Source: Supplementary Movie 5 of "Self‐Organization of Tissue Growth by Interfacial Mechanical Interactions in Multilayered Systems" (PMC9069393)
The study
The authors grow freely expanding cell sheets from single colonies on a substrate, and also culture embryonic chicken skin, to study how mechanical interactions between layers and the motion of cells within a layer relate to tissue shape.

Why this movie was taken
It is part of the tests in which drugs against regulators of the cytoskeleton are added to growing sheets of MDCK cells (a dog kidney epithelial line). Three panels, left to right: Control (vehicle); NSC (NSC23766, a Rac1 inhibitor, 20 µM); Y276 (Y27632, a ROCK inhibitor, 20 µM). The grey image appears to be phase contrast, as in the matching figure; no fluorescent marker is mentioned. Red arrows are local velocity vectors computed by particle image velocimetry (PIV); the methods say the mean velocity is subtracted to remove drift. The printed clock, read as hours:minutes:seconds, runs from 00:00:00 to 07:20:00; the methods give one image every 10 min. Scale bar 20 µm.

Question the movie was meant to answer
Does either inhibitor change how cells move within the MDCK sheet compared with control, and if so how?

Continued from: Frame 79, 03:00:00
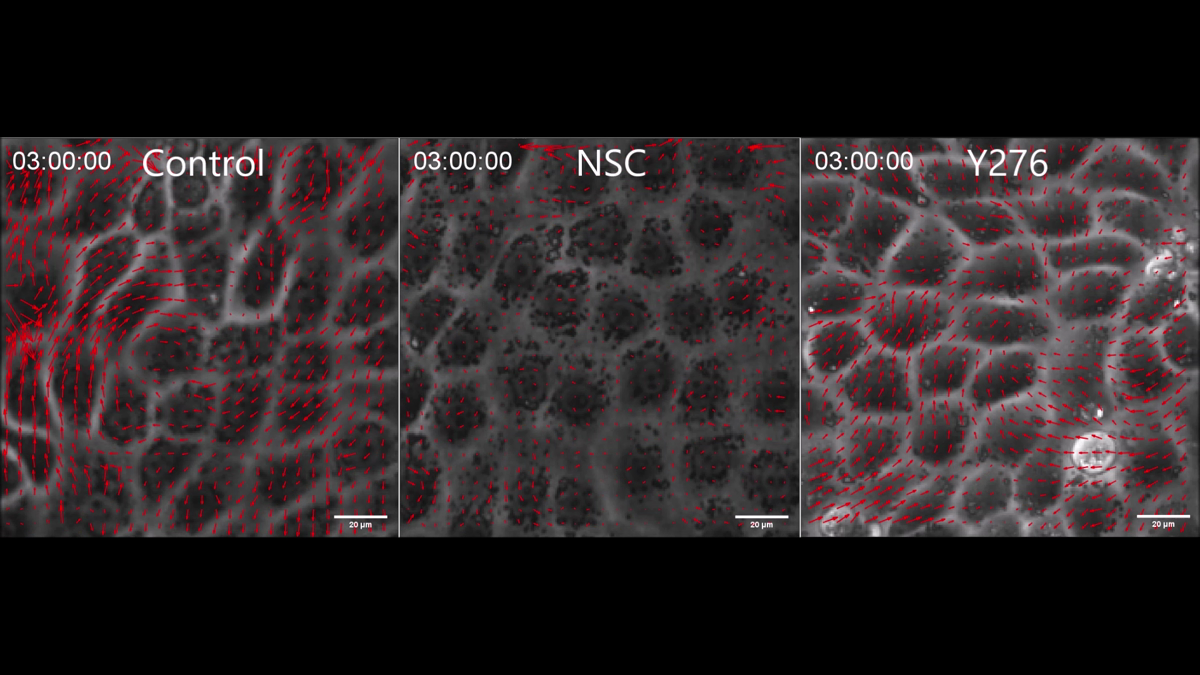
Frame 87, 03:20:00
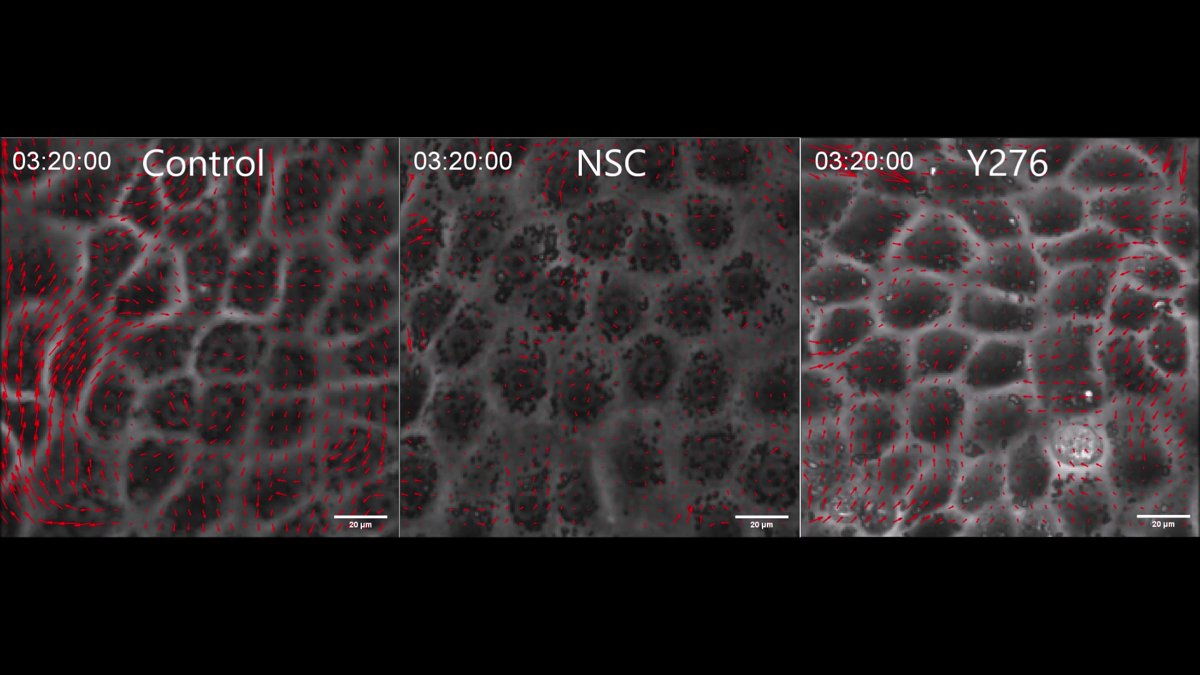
One rounded cell in the ROCK-inhibited sheet flattens back into the epithelium. The refractile body near the field edge becomes a smooth sphere by 190 minutes, then by 200 a darker, spread cell bordered by neighbours. That argues against extrusion for this cell and fits respreading after mitosis or transient rounding; a sister cannot be identified. In the opposite lower corner, two granular, rounded cells now lie side by side where bright fragments and a dome were seen, so a division there is plausible. The lower sphere dims and turns granular, perhaps starting to flatten too, though it stays round and undivided. The inward push crosses the large pale cell at 190 minutes, then weakens and turns downward beyond the sphere. Slab-like cells shorten along the axis of that push and pack closer, so the compression is undoing the earlier sideways stretch.

The control swirl loses its far arm: fast flow now curves along one side, while motion elsewhere becomes small. Cells at its slow centre form a compact, sharply bordered group, so junctions evidently permit strong local speed differences without a gap.

Rac1-inhibited cells shift slightly and their granules rearrange, but neighbours remain the same.

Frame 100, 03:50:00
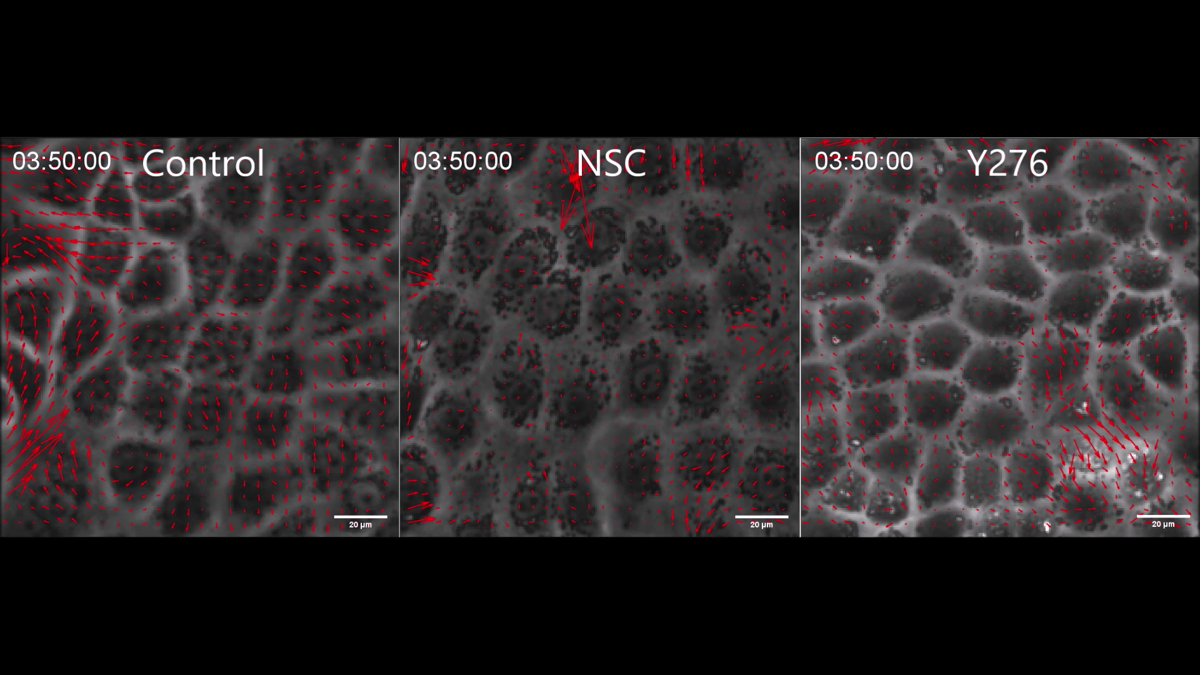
The refractile ROCK-inhibited cell now loses its spherical form: it shifts toward the lower field edge by 210 minutes, its outline breaks at 220, and by 230 only an irregular bright patch with scattered fragments remains, some over the adjacent dark cell. I must weaken my flattening reading, since fragmentation fits death or extrusion better, although an unresolved division remains possible. Cells above it move toward the site without a visible gap, perhaps closing around it, but the longest vectors may track fragments. The paired cells in the opposite lower corner stay side by side with a border between them, which strengthens the division reading there. Elsewhere this sheet quiets once the compression ends, leaving compact polygons where slabs were.

In the control, the fast curved stream slows by 220 minutes, then a sideways stream appears across upper cells while the tapered cell rounds. The central group stays slow, so motion is again re-routed.

Rac1-inhibited cells keep their neighbours. The curved margin around a broad, pale lower cell, faint since the first hour, brightens, perhaps because that edge thickens or overlaps a neighbour. The abrupt crossing vectors above lack matching cell displacement.

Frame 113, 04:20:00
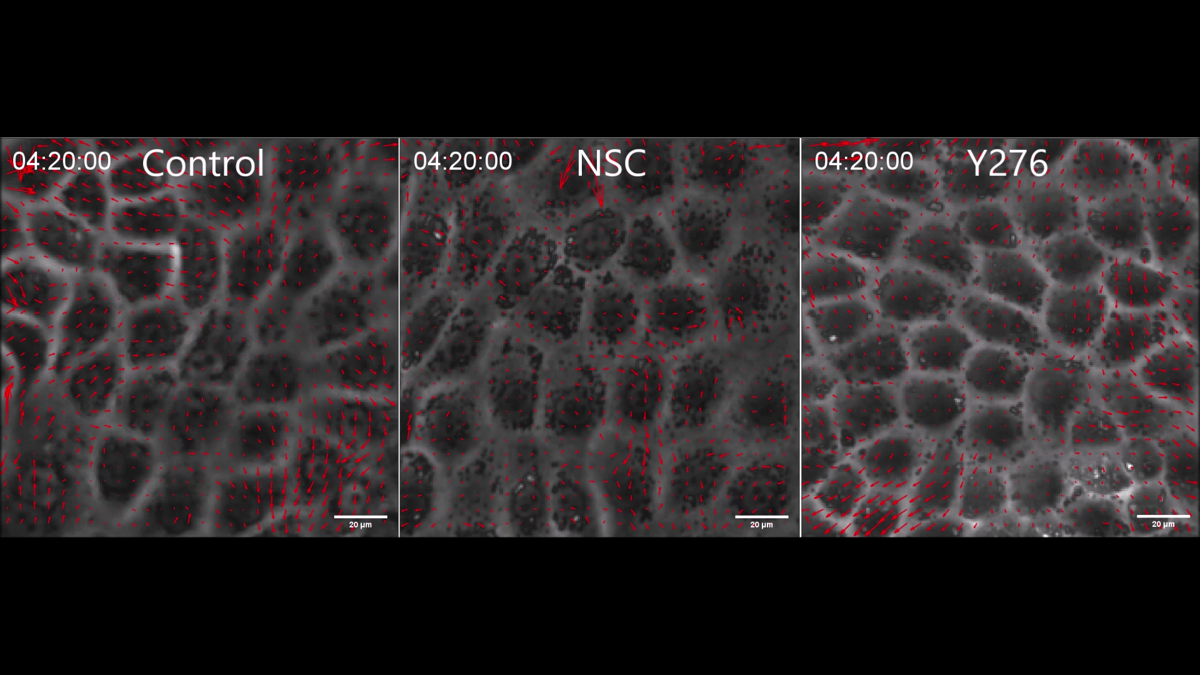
The ROCK-inhibited sheet is restoring itself around the fragmenting cell without opening a gap. Neighbours above keep shifting toward the site at 240 minutes, then slow and turn sideways as the bright granular patch dims. A refractile ball appears at its lower side at 250 and is gone by 260, when a granular cell and a smaller, smooth-bordered one lie side by side there. My preference for death now looks too strong: respreading daughters are plausible, but debris over surviving neighbours is not excluded. A separate fast stream starts in the opposite lower corner.

The control's upper sideways stream lasts through 250 minutes, then collapses. The long, curved cells beside it become broader polygons, while one cell ends squared off with a bright raised edge against a narrow, upright neighbour. This fits local crowding followed by relaxation.

The Rac1-inhibited sheet shows its first coordinated movement: from 240 minutes several cells in line shift together toward the lower edge, pressing into the broad pale cell whose curved margin begins to fade. Relative speed rises to roughly twice its earlier level, though still below control, and cells in that line become taller, so protrusion or a neighbour's pull is not abolished.

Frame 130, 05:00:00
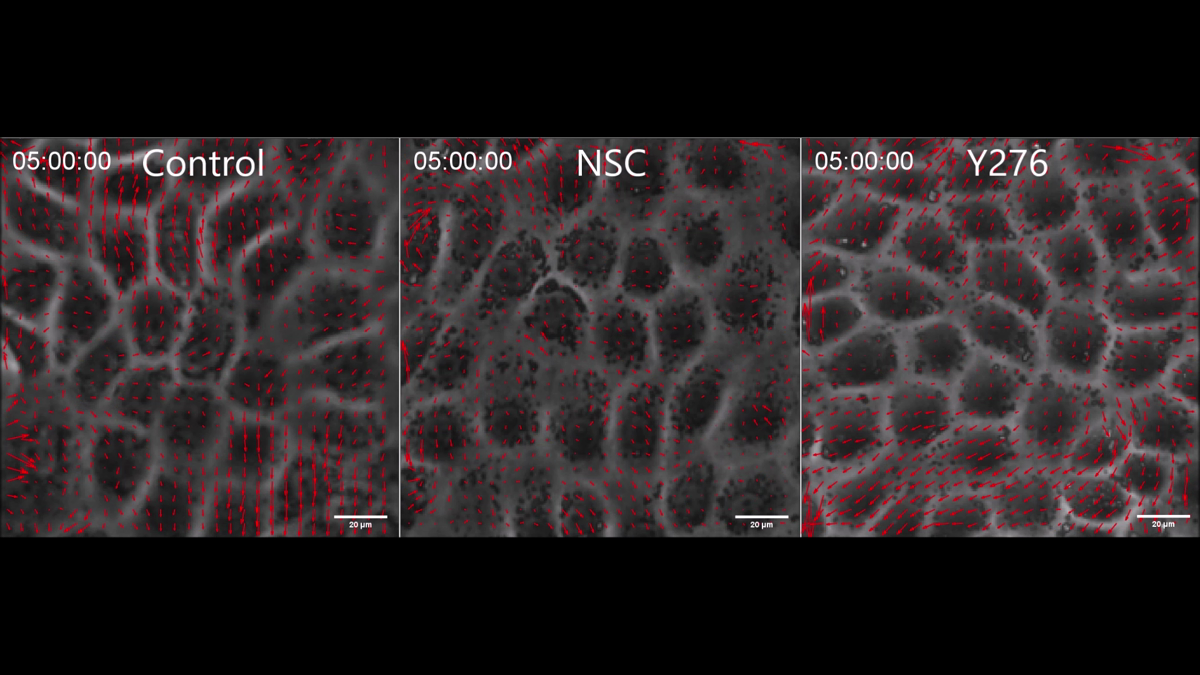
The control sheet is being drawn out between two streams. The squared-off cell loses its bright edge by 270 minutes; from 280, cells above it and then its narrow neighbour stream toward the upper edge, while a broad lower group on the far side moves the opposite way from 290. The squared cell follows and becomes taller and narrower, and cells just below become upright ovals without a gap. Junctions probably transmit this pull, turning the earlier crowding into stretch.

The ROCK-inhibited corner stream persists for 40 minutes and recruits cells across the lower side, where some elongate along the flow. From 280 minutes the upper cells move the opposite way, so the sheet spreads in both directions rather than sliding as one unit, and cells look larger. Beside the stream, the bright fragments clear to leave two adjoining, well-bordered cells, favouring respreading daughters, although cleavage was never seen.

The Rac1-inhibited sheet continues to be drawn out slowly, at about 10% per hour, and its lower cells become narrow and upright with clearer borders. One cell develops a growing bright arc over a dark crescent, perhaps a retracting or overlapping edge.

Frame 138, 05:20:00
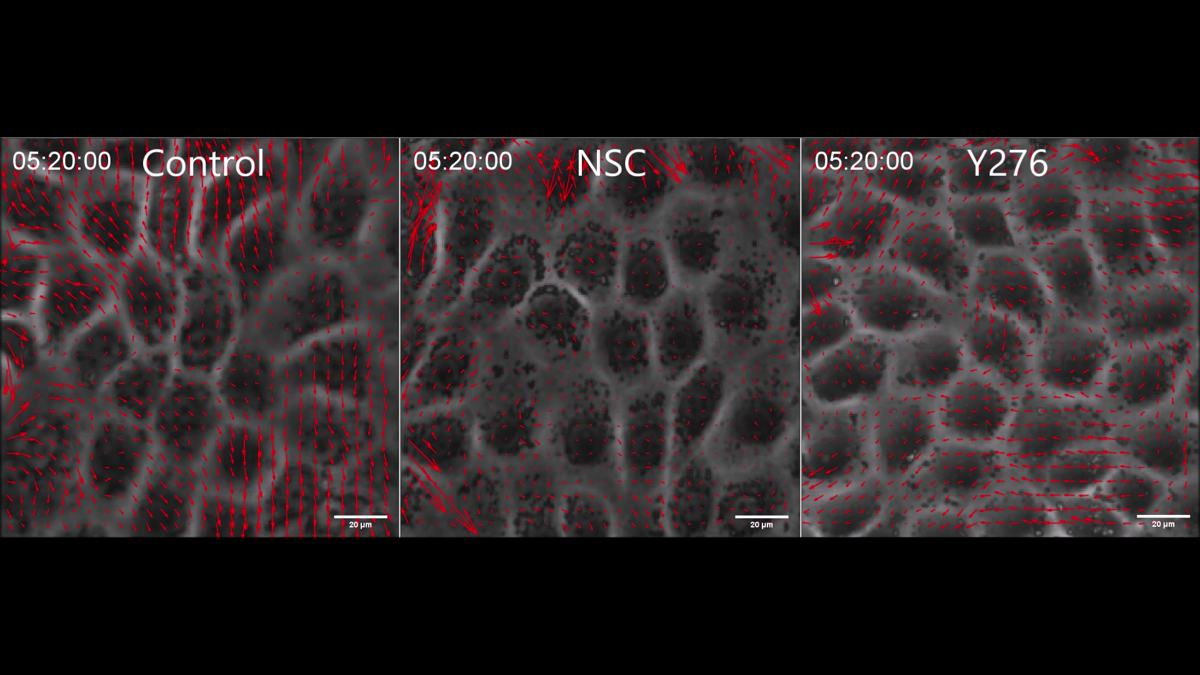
The control sheet keeps being drawn out, but the upper pull now fans rather than running in one line. At 310 minutes the squared cell and its narrow neighbour still stream toward the upper edge while cells to one side move away laterally. By 320 these motions merge into a diagonal stream that recruits the upright oval cell below, which tilts and tapers toward it. The granular cell beside it follows less, yet their shared border holds. This fits tension spreading through junctions and reorienting followers, though active crawling could contribute. The lower group on the far side keeps moving the opposite way, so the stretch has now lasted about half an hour.

The ROCK-inhibited stream weakens at 310 minutes, then re-forms on a more sideways course by 320, while cells across the upper sheet move the opposite way. The spreading has therefore given way to shear and rotation. Cells remain joined and many become compact polygons, so reduced contractility has neither fixed a direction nor removed opposed streams.

Rac1-inhibited cells keep their neighbours as the slow drawing-out continues. The bright arc dims, then returns broader, which favours a fluctuating overlap over steady retraction. Their long vectors at the field edges lack matching interior displacement.

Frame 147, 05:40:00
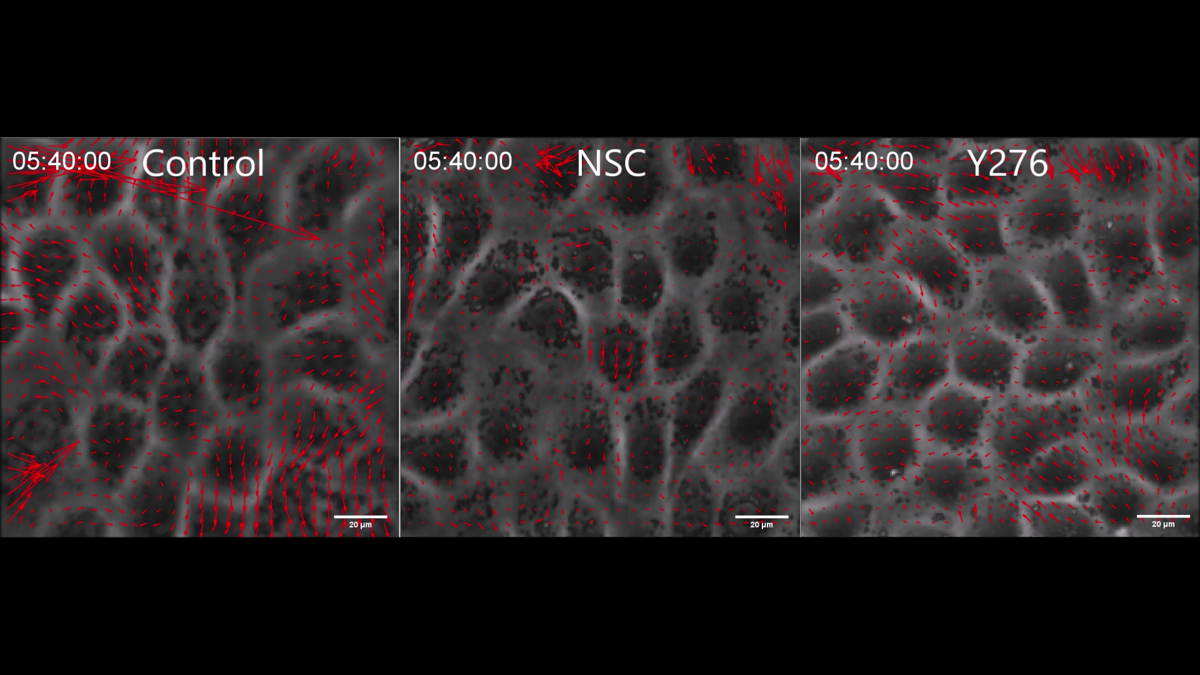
The control stream reaches its peak and then relaxes, having moved a chain of cells rather than just tilting them. At 330 minutes, the diagonal pull strengthens and recruits the rounded cell below, which was nearly still before. By 340 the stream is slower, but that cell has wedged upward between its neighbours, and the upright oval cell has become teardrop-shaped, broad toward the flow with a narrow, granular rear. This polarity fits either active crawling or being towed through junctions. The granular cell beside them lags, yet no gap opens. Below, the opposite-moving group persists and now veers diagonally at its upper edge, so stretching continues as the pull above weakens.

The ROCK-inhibited sideways stream does not last: it shrinks to a diagonal patch at 330 and then to weak vertical motion along one side, with polygonal cells still joined.

Rac1-inhibited cells keep their neighbours. One central cell briefly shifts without recruiting others, and the bright arc persists as a broader, steeper cap, still consistent with overlap.

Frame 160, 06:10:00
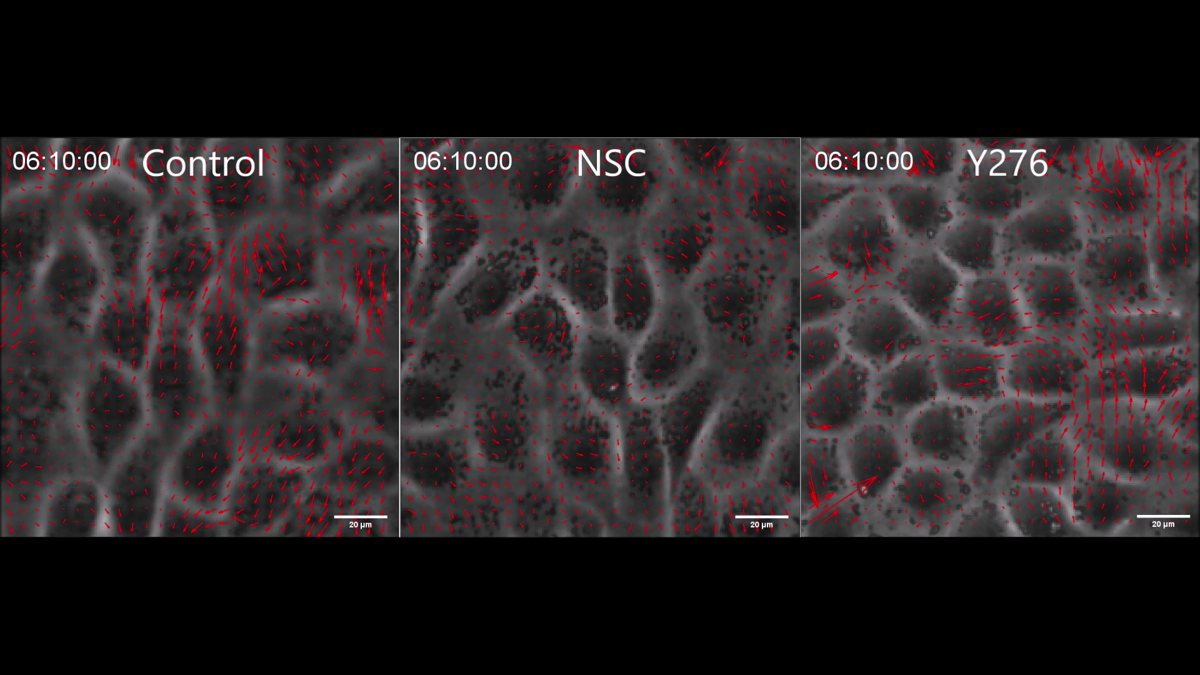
The control sheet passes its upward pull to cells that had been lagging. The granular cell, nearly still at 340 minutes, moves upward at 350 and faster at 360. By 370 the cells below and beside it follow in a narrow column, drawn into long, upright shapes without a gap. Its earlier lag was therefore a delay, not anchorage. The rounded cell slows and becomes an oval with a pointed front. The lower group turns diagonal, then sideways, so direct opposition eases. Junctional towing or newly aligned crawling could explain this sequential recruitment.

In the ROCK-inhibited sheet, the weak vertical motion I described did not die out: it widens along the same side through 370 minutes. Cells there flatten into slabs across the stream, probably compressed along it, while central cells briefly move sideways.

Rac1-inhibited cells move more than before, at roughly 6 to 7 µm/h relative to the sheet, nearly twice the rate of the first four hours, and central cells become narrow and upright. The cell beneath the bright arc rounds and gains a more complete border as the arc and dark crescent fade. This fits resolving overlap, with junctional remodelling now accompanied by slow coordinated displacement.

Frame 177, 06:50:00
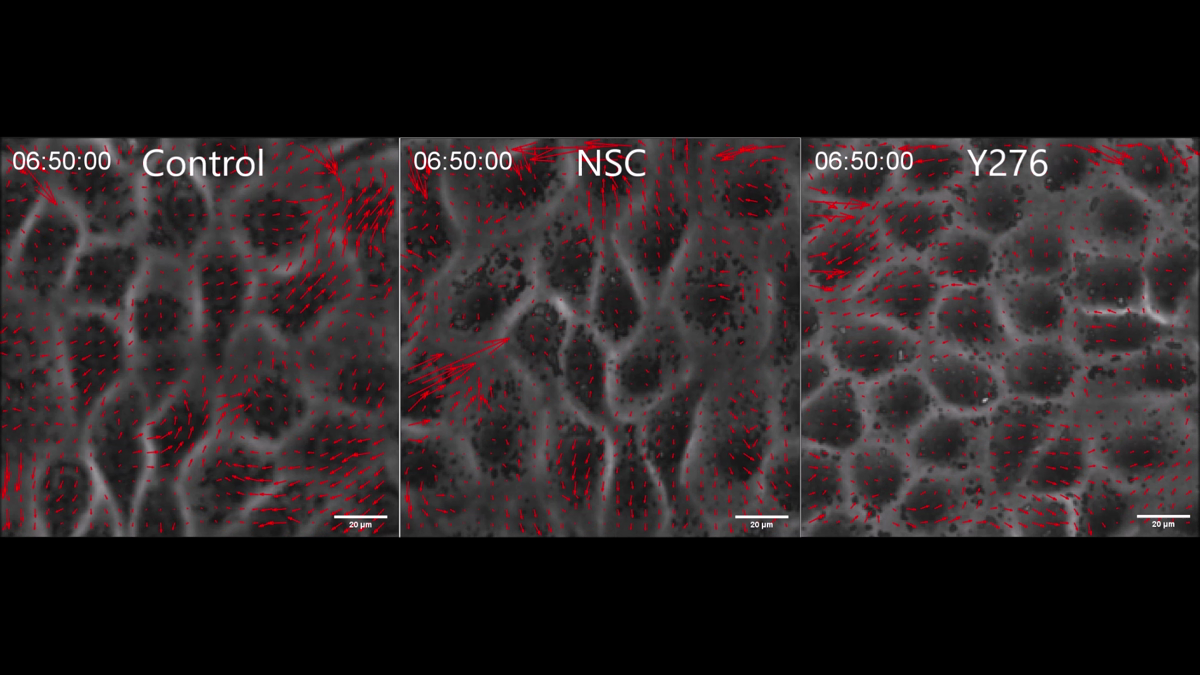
The control sheet ends its upward pull in sequence, then re-routes. By 380 minutes the column's motion has passed back to a granular follower, which rises and becomes dome-topped, then slows; the upright cell ahead shortens, as if stretch were easing. Cells below shift sideways toward the dome-topped cell at 390, then one wedges up beside it as a narrow teardrop. By 410 its neighbour veers diagonally away, while a separate diagonal stream strengthens on the far upper side. Towing or crawling could do this; no gap opens.

The ROCK-inhibited side stream collapses by 380 minutes, yet its slab-like cells stay flattened, so current flow alone does not maintain their shape. A sideways stream appears among the lower cells at 390 and continues to 410, while upper cells on the opposite side move the other way, so this sheet shears gently.

In the Rac1-inhibited sheet, central cells narrow, taper and shift by a fraction of a cell width, and a bright cap returns over the rounded cell. The overlap I called resolving therefore probably persists or re-forms. These shifts keep direction between intervals, and overall relative speed now approaches that of the ROCK-inhibited sheet. The fast side vectors lack a clear matching shift.

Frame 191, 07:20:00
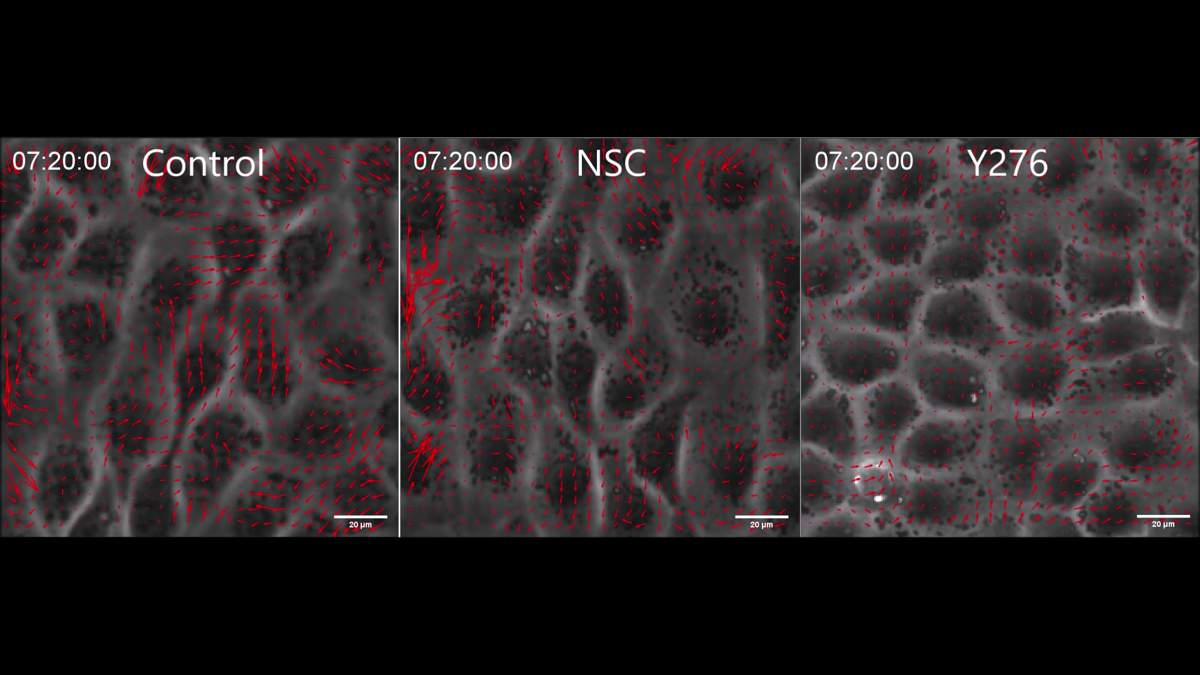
The control sheet re-routes once more. The diagonal stream on the far upper side draws in cells below it by 420 minutes, then fades as an upper neighbour moves sideways and, by 440, two lower cells rise together. The narrow teardrop has climbed between its neighbours and a domed cell follows, so followers advance after those ahead without a gap; towing or crawling could do this.

The ROCK-inhibited streams weaken, leaving joined, compact polygons. Some slab-like cells now become taller, so the flattening I described was slow to relax rather than permanent. At 430 minutes a refractile, granular body appears near the lower edge, shrinking to bright spots by 440; death, extrusion and division remain unresolved.

Rac1-inhibited cells now move at their fastest, about 9 to 10 µm/h, as upper and lower cells draw apart, and the bright cap fades again. This equals or exceeds the ROCK-inhibited sheet and approaches control.

Over the movie, Rac1 inhibition goes with weak, poorly coordinated motion for about four hours and then partial recovery, whereas ROCK inhibition leaves cohesive, intermittent streaming. This fits a need for Rac1-driven protrusion, but one field per condition cannot establish it.

